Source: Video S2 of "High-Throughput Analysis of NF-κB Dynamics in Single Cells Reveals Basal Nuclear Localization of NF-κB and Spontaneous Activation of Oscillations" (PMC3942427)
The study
The authors develop an automated method to track hundreds of living mouse embryonic fibroblasts and measure how the transcription factor NF-κB is distributed between nucleus and cytoplasm over time, with and without the inflammatory signal TNF-α.

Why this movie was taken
It belongs to a set of four control movies (stained and non-stained cells, Hoechst and GFP channels) made to check for phototoxicity. The cells are GFP-p65 knock-in fibroblasts, expressing the NF-κB subunit p65 fused to GFP at physiological levels. They were stained with the vital DNA dye Hoechst 33342 (50 ng/ml), imaged at 405 nm; that channel is in a companion movie. Only the GFP channel is shown here (488 nm; green = GFP-p65, a dim signal). Single panel, confocal, 20× objective, open pinhole, optical slice about 10.7 µm thick. One frame every 6 min for 15 h. No printed clock or scale bar. The paper does not say whether TNF-α was added in this movie.

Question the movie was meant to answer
How do Hoechst-stained cells fare over 15 h of repeated imaging, in survival and division, compared with non-stained cells?

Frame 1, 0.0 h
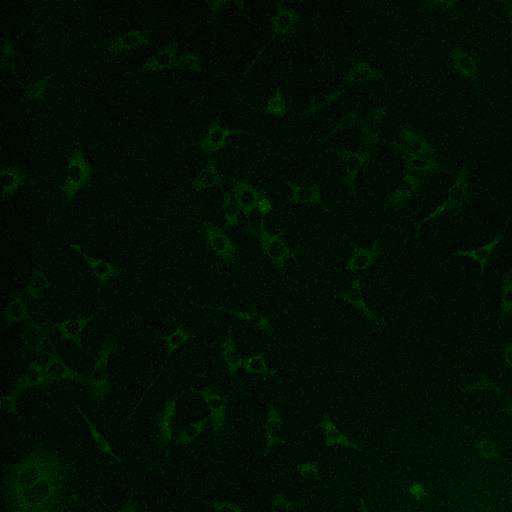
These fibroblasts hold NF-κB in reserve. GFP-p65, made from its own locus at physiological levels, is normally bound in the cytoplasm by IκB proteins. From other work, TNF-α activates the IKK kinase, IκB is degraded, and p65 enters the nucleus within tens of minutes. There it switches on genes including IκBα, whose new protein carries p65 back out. The experiment asks something more basic: whether cells carrying Hoechst in their DNA tolerate 15 h of repeated illumination. Excited Hoechst can generate reactive oxygen and DNA lesions, which could stall division or kill cells.

At the start, the pathway looks at rest: in most cells whose nucleus can be made out, p65 fills the cytoplasm and leaves the nucleus as a dark oval, so little has accumulated there. The population is sparse and mostly well attached, with spindle-shaped or multipolar bodies and long thin processes typical of migratory fibroblasts. A few compact, brighter cells, one beside the central cluster, have rounded up; they could be entering mitosis, loosely attached or dying, and one frame cannot decide. One unusually large, spread cell may be polyploid or have more than one nucleus. Widespread damage is not evident, so this is the baseline for later division or death.

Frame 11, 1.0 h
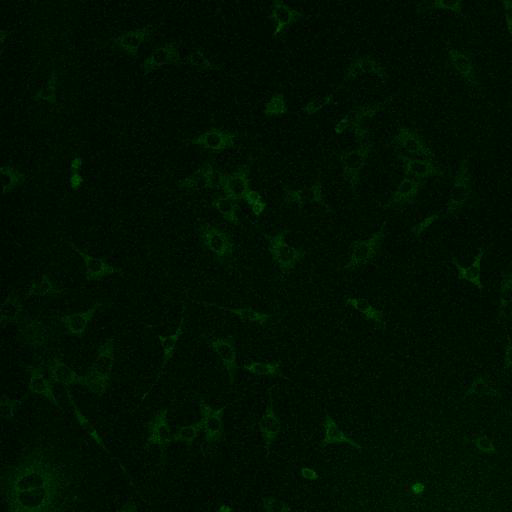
At least one Hoechst-loaded fibroblast can complete mitosis under this illumination. A spread cell left of the central cluster pulls in its edges by 0.2 h, while its nucleus still excludes p65. By 0.3 h the nuclear outline is lost, probably because the envelope has broken down and p65 mixes through the cell. It is round by 0.7 h and has become two adjoining bodies by 1.0 h, so it reached cytokinesis without an obvious long mitotic delay. Its brightening probably reflects rounding, which thickens the cell, rather than more p65.

The compact cell beside the central cluster also becomes a pair by 0.7 h, so it was mitotic. A cell at the lower edge rounds up by 0.8 h without a nuclear outline, probably another mitosis beginning. The rounded cell near the lower right stays compact and undivided; its fate is open. The giant cell contains two p65-poor ovals, favouring two nuclei, perhaps from failed cytokinesis.

Rounding is not always mitosis here: a second cell at the lower edge contracts at 0.3–0.7 h around a nucleus that still excludes p65, then re-spreads, and a small cell near the bottom contracts the same way by 0.9 h. Both probably loosened their adhesions. Elsewhere p65 stays mainly cytoplasmic, with no synchronous nuclear entry suggesting a TNF-α response.

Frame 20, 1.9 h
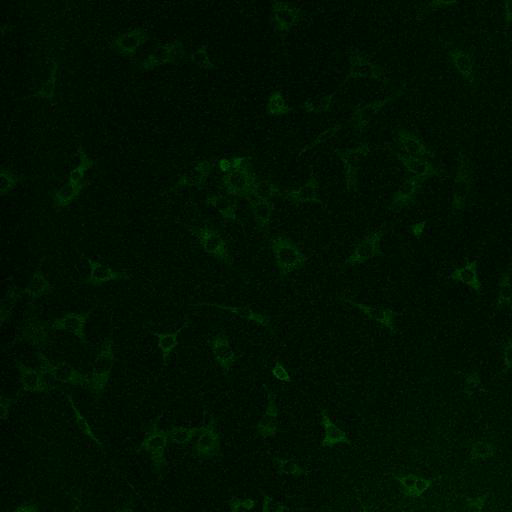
Hoechst-loaded fibroblasts are finishing division and returning to interphase. The left pair and the pair beside the central cluster flatten and spread, and each now shows p65-poor nuclei, so nuclear envelopes have probably re-formed and p65 is again kept out. A cell above the cluster starts a new mitosis: it draws in at 1.2 h, loses its nuclear outline by 1.3 h and is two bodies by 1.8 h, again with no sign of a long arrest.

Two mitoses run longer. The lower-right cell, round since the start, becomes two-lobed only at 1.4 h and then flattens with two p65-poor nuclei side by side in what looks like one outline, so cytokinesis may be incomplete. The lower-edge cell stays round for about an hour and shows two lobes by 1.9 h. The giant cell contracts abruptly between 1.1 and 1.2 h and remains as a bright cap at the field edge, so mitotic rounding or loss of adhesion is possible.

Rounding alone does not mean mitosis: a spindle cell below centre contracts for about half an hour and re-opens around its nucleus undivided, and the small cell near the bottom, contracted since 0.9 h, re-spreads by 1.7 h. p65 stays cytoplasmic in most interphase cells.

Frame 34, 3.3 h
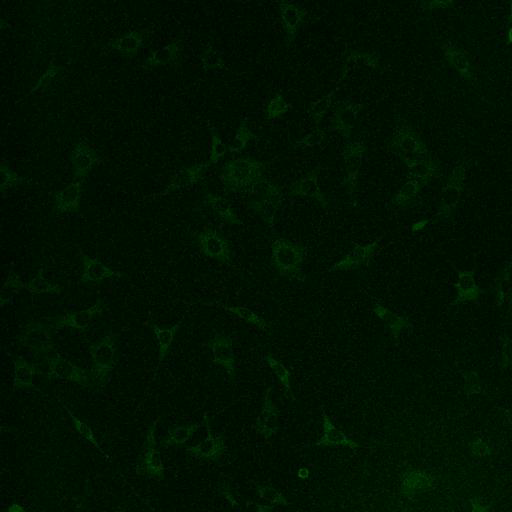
The newly divided fibroblasts are re-entering interphase and regaining motility, so Hoechst has not blocked recovery after mitosis in these cells. The compact daughters above the central cluster flatten by about 2.4 h with p65-poor nuclei, then elongate and move apart, probably as actin protrusions and adhesions are rebuilt. The left pair has also spread and separated.

The lower-right cell behaves differently: it flattens into one broad body with no boundary between daughters, and its two nuclei stay pressed together in the companion Hoechst channel. Its mitosis therefore probably ended without cytokinesis, leaving a binucleate cell. By 3.3 h its nuclei no longer stand out as dark ovals; p65 may have entered them, or a thick, poorly focused cell body may hide them.

The small cell near the bottom contracts again by 2.9 h into a round body with a dark centre, as it did at 0.9–1.5 h. Its nucleus still excludes p65, so this is probably another loss of adhesion rather than mitosis. The spindle cell below centre re-extends without dividing, supporting transient retraction. The giant cell persists only as a rounded cap at the field edge. p65 remains mainly cytoplasmic elsewhere, with no synchronous nuclear entry.

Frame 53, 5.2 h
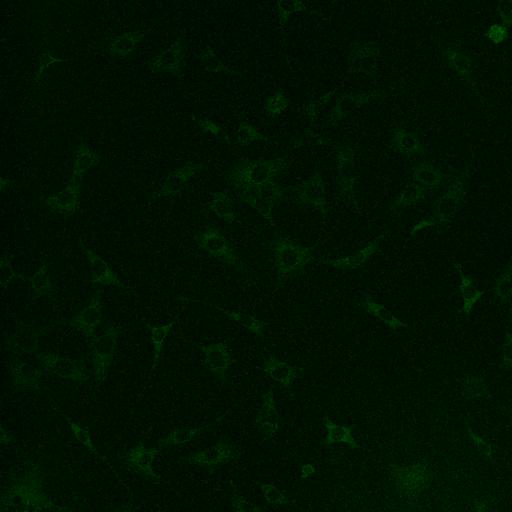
The population is mostly in motile interphase: no fibroblast divides in these two hours, after five mitoses in the first two. So abrupt a lull could be chance, but a block to mitotic entry is also possible. Migration machinery still works. The spindle cell below centre alternates between spindle and oval forms and ends as a broad polygon with a p65-poor nucleus, so it is probably trading polarity for spreading along several edges. To its right, another cell draws out into a spindle.

The giant cell returns: from about 3.8 h it spreads back in from the field edge, and by about 4.7 h its rim encloses several dark compartments, so it was rounded for over two hours and then re-adhered undivided as far as can be seen. The small cell near the bottom partly re-spreads at about 3.7–4.0 h and again at 4.6–4.8 h between contractions, which argues for unstable adhesion rather than injury. A compact, bright cell enters at the upper right edge. By 4.3–4.7 h it already shows two p65-poor compartments, so it is probably a poorly attached interphase cell with two nuclei or one lobed nucleus, not a mitotic one.

p65 remains excluded from most nuclei. The exceptions are the lower-right binucleate cell, whose nuclei do not stand out, and an angular cell near the bottom, where exclusion weakens briefly around 3.7 h.

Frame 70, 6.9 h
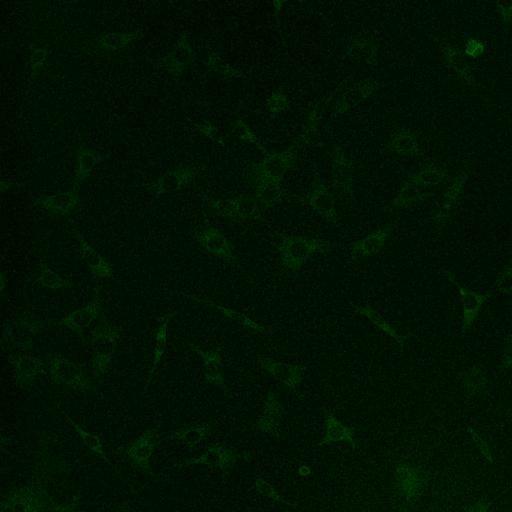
A fragment of cytoplasm, rather than a whole cell, collapses here, while the Hoechst-loaded fibroblasts stay attached and motile. The thin, curved body right of the central cluster becomes lumpy by 5.5 h, shrinks by 6.0 h into a sphere smaller than a nucleus, moves against its elongated neighbour and fades from view at about 6.9 h. It never showed a p65-poor nucleus, and the companion Hoechst channel shows no nucleus in it, only weak signal, through the preceding five hours. It is therefore probably an anucleate piece, perhaps a tail torn from a migrating cell, and its loss cannot be counted as a cell death. The neighbour may have taken it up. Its brightness more likely reflects compaction than new p65.

Retraction is usually reversible: a cell near the bottom becomes a compact oval by 5.8 h, keeps its nucleus, then re-extends into a spindle. Its small neighbour loosens into an irregular shape at about 6.1–6.4 h and contracts again. The upper-right cell remains rounded with a lobed nucleus that is not condensed in the Hoechst channel, so it is poorly attached rather than mitotic.

I see no division, and p65 remains cytoplasmic in most interphase cells.

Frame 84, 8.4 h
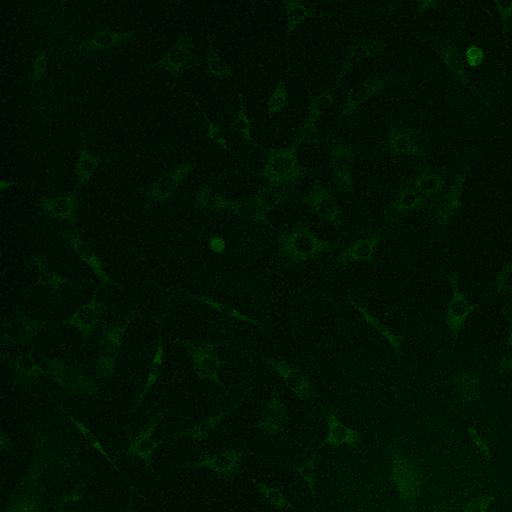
A Hoechst-loaded fibroblast appears to enter mitosis after a lull of about six hours, so the population has not completely stopped cycling. The cell below and left of the central cluster keeps a clear p65-poor nucleus until 7.9 h, pulls in to a short spindle without a nuclear outline by 8.1–8.2 h and is round by 8.4 h. Losing p65 exclusion while rounding fits nuclear envelope breakdown, as in the earlier divisions, and the chromatin condenses at the same time in the companion Hoechst channel. Early death could look similar, so two daughters are still needed as proof.

The small cell near the bottom starts putting out extensions after 7.4 h and is spread and angular by 8.4 h, its fullest recovery since the start of its repeated contractions, so its adhesion machinery still works. A compact cell above the cluster likewise lengthens into an oval. The upper-right cell stays rounded, with two p65-poor compartments visible at about 7.3–7.7 h; a nucleus that still excludes p65 rules against mitotic arrest and favours poor adhesion.

p65 remains cytoplasmic in most interphase cells.

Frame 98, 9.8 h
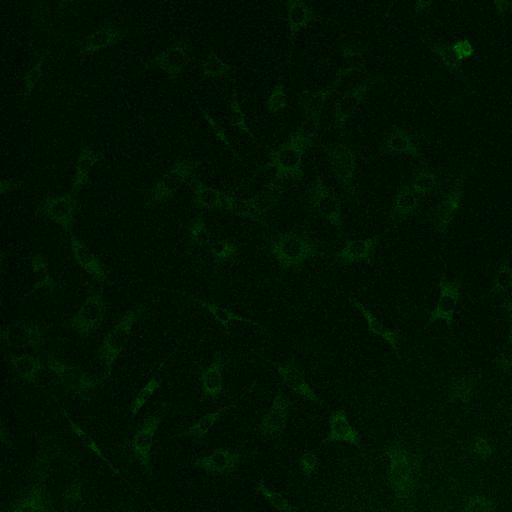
The Hoechst-loaded cell that rounded up at 8.4 h was in mitosis: it now completes division, removing the early-death alternative. It is still round at 8.6 h, pinches into two lobes by 8.7 h and draws apart into daughters by 9.1 h, so rounding to cleavage again takes under an hour. Both then flatten, and each shows a p65-poor nucleus, on the side facing its sister, which fits re-formed envelopes excluding p65. A faint bridge seems to link them until about 9.6 h, so final separation is less certain than cleavage. Even after nine hours of imaging, this cell's spindle and contractile ring worked.

The small cell near the bottom rounds again by 8.9 h around a dark centre, then begins to broaden by 9.8 h: its adhesion is unstable but reversible. A spindle cell below the new daughters shortens as its long process thins, probably tail retraction during migration.

The upper-right cell becomes more irregular, pushing out short corners while keeping its p65-poor compartments, so it is probably attempting to re-adhere rather than dividing or dying. Elsewhere p65 stays mainly cytoplasmic.

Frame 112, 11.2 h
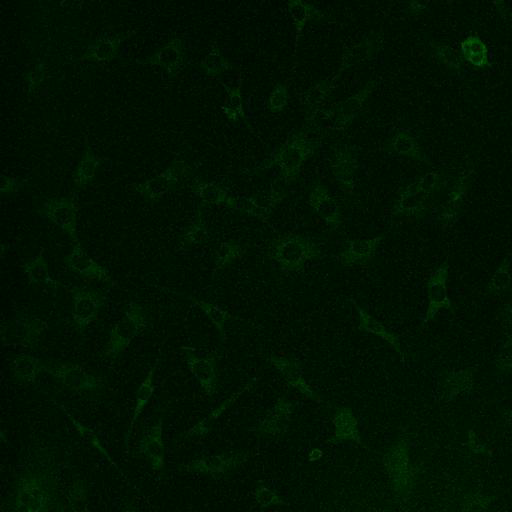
The upper-right cell is rebuilding its adhesions after hours of rounding. After staying compact through 10.0 h, it gradually enlarges, and by 11.2 h its bright cytoplasmic rim encloses clear p65-poor compartments. These were visible while it was round and its chromatin never condensed in the companion Hoechst channel, so it is recovering from poor attachment, with two nuclei or one deeply lobed nucleus, rather than leaving mitosis.

An angular cell near the bottom begins what is probably a spontaneous NF-κB response. Its nucleus is clearly p65-poor at 9.8 h, about half as bright as the surrounding cytoplasm, and nearly equal to it by 11.2 h. The nuclear signal rises by about half while the cytoplasmic signal falls slightly, as expected if p65 moves inward; cytoplasm lying over the nucleus would not explain that exchange so easily. The cell stays spread and its chromatin uncondensed, which excludes mitosis. Neighbours keep dark nuclei, so the trigger is local to this cell.

The new daughters left of centre each have a p65-poor nucleus and spread thinner, so this late division leads back to interphase. The small cell near the bottom contracts again around a dark centre by 10.6 h. Its neighbour at the lower edge rounds up at 10.0–10.3 h, then re-spreads undivided.

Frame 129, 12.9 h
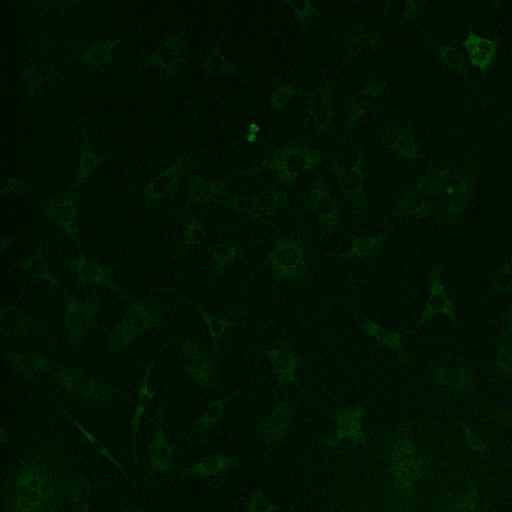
Two sister cells die together, while most Hoechst-loaded fibroblasts stay attached. The two thin cells above the central cluster are the daughters of the division seen there at 1.8 h. They come into contact at about 11.2 h, lose their processes, and by 11.5 h are two small, bright bodies. They are not new daughters: each body contains one of the two existing nuclei in the companion Hoechst channel, each is smaller than a neighbouring nucleus, and they stay compact to 12.9 h, whereas earlier daughters flattened within about an hour. Collapse by apoptosis fits, with the brightness reflecting compaction of p65. Near-simultaneous death of sisters suggests a shared cause, perhaps damage inherited from their mother or suffered around her mitosis, but this is a guess.

The angular cell near the bottom stays spread with as much p65 over its nucleus as around it for the whole interval, so its probable NF-κB entry is sustained rather than a brief pulse. The small unstable cell spreads at about 11.7 h, contracts, and moves against the angular cell by 12.6 h; the Hoechst channel still shows its separate nucleus there.

The upper-right cell becomes angular and extends short protrusions, still with p65-poor compartments. Elsewhere p65 remains cytoplasmic.

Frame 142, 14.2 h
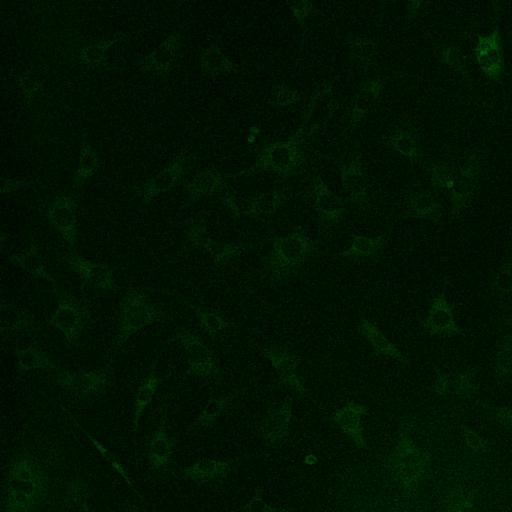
The dead sister cells above the central cluster lose their contents. Both stay small and bright until 13.4 h, fade sharply at 13.5 h and persist in place as faint shells, while neighbouring cells do not dim and their compact chromatin stays bright in the companion Hoechst channel. Bleaching would not be this abrupt or local, so their membranes probably ruptured (secondary necrosis) and GFP-p65 leaked out while DNA stayed behind.

The angular cell near the bottom is starting to clear its nucleus: nuclear p65 stays level with the cytoplasm to about 13.4 h and falls to roughly three quarters of it by 14.2 h, where a faint dark nucleus reappears. Such a return fits re-export by newly made IκBα, although nothing here reports IκBα. This supports a reversible NF-κB response of about three hours.

The small unstable cell beside it survives. It spreads thinly against its neighbour, is seen as a thin body at 13.8 h and retracts into a round body with a dark centre by 14.0 h.

The upper-right cell elongates, keeping its p65-poor compartments. The triangular cell on the right draws in its long process with its nucleus intact. I see no new division, and p65 remains cytoplasmic in most cells.

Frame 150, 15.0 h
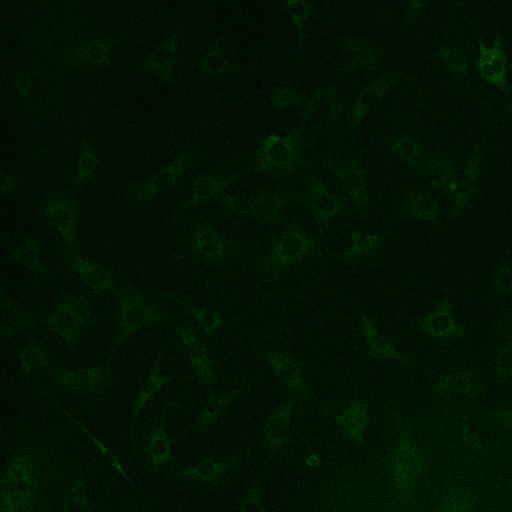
A living fibroblast may now be clearing its dead neighbours. The faint remnants above the central cluster still lie apart from the large cell below them at 14.2 h, touch its edge by 14.3 h, and by 15.0 h form a bright patch on that cell's margin, where their compact chromatin also sits in the companion Hoechst channel. Fibroblasts can engulf apoptotic debris in other settings, so early uptake is plausible, but the remnants may simply stick to the surface. The cell has also withdrawn its long left process, which could have pulled them in.

The two daughters of the late division draw back together: from 14.3 h their nuclei lie side by side, and at 15.0 h one cytoplasmic rim surrounds both. They may overlap, or a bridge never cut may have let them fuse back into one binucleate cell.

The small unstable cell stays contracted, and the upper-right cell remains spread with its p65-poor compartments. I see no new division. Over 15 h, six Hoechst-loaded cells reached mitosis, five of them in the first two hours; four clearly pinched into two bodies, and two sister cells died. Most cells stayed attached and motile with cytoplasmic p65, so gross killing is unlikely, but the near absence of later mitosis points to a possible cell-cycle block.

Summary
Resting fibroblasts hold GFP-p65 in the cytoplasm, bound (from other work) by IκB, so the nucleus appears as a dark oval. Mitosis disrupts this, probably because envelope breakdown mixes p65 through the rounded cell; exclusion returns as daughters spread. Five cells divided or tried to in the first two hours: the left cell (two bodies at 1.0 h), one beside the central cluster (0.7 h), one above it (1.8 h), one at the lower edge (two lobes by 1.9 h) and the lower-right cell, which stayed binucleate, so its cytokinesis probably failed. One further cell, left of centre, rounded at 8.4 h and cleaved by 8.7 h; its daughters drew back into one outline at 14.3–15.0 h. The two sisters born above the cluster at 1.8 h collapsed together at about 11.4 h, lost their GFP-p65 at 13.5 h and later touched a neighbour. Many other cells contracted and re-spread without dividing, with p65-poor nuclei throughout. One angular cell probably took p65 into its nucleus for about three hours; there was no synchronous NF-κB response.

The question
The movie, read beside its control, answers in part. Survival looks good: two sister cells die, and most cells at 15.0 h are attached with p65-poor nuclei. The non-stained GFP movie is no better in this respect, with at least three cells collapsing after about 10 h. Division differs. Stained cells show five mitoses in the first two hours and one in the next thirteen. Non-stained cells, fewer at the start (roughly 35 against nearly 60), show at least ten clear divisions, nine of them after two hours and spread to 13 h. Cells already near mitosis seem to be spared, while later entry largely stops, as a DNA-damage checkpoint would produce. In other work, 57 nM Hoechst 33342 already slowed proliferation of a retinal epithelial line [PMC11468280]; 50 ng/ml is above that. A related dye caused DNA damage and G2 arrest [PMC5962532]. One field per condition, and counts by eye, leave chance and cell density open.

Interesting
1. The angular cell near the bottom shows nuclear p65 rising from about 0.4 of the perinuclear level at 8.7 h to equality at 11.3–13.4 h, then falling to 0.7 by 14.3–15.0 h, without chromatin condensation. A spontaneous NF-κB response is likely, perhaps triggered by DNA damage. Confidence is moderate; thin optical sections and an IκBα reporter would test it.

2. Several cells end with more than one nucleus or a lobed one: the lower-right cell after failed cytokinesis, the upper-right cell, whose compartments were present when it entered at 4.3–4.7 h, and perhaps the late daughters. The giant cell has two p65-poor ovals until 1.1 h, rounds at the edge from 1.2 to 3.8 h, re-spreads, and shows four or five compartments after about 11 h. It may have slipped out of mitosis with fragmented nuclei, but lobing during re-adhesion is possible. Confidence is low; a wider field and DNA-content measurements would test it.

3. Two sisters dying within minutes of each other, about 9.6 h after their mother's mitosis, suggests inherited damage. Confidence is low from one pair; scoring sister fates in stained and non-stained cells would test it.

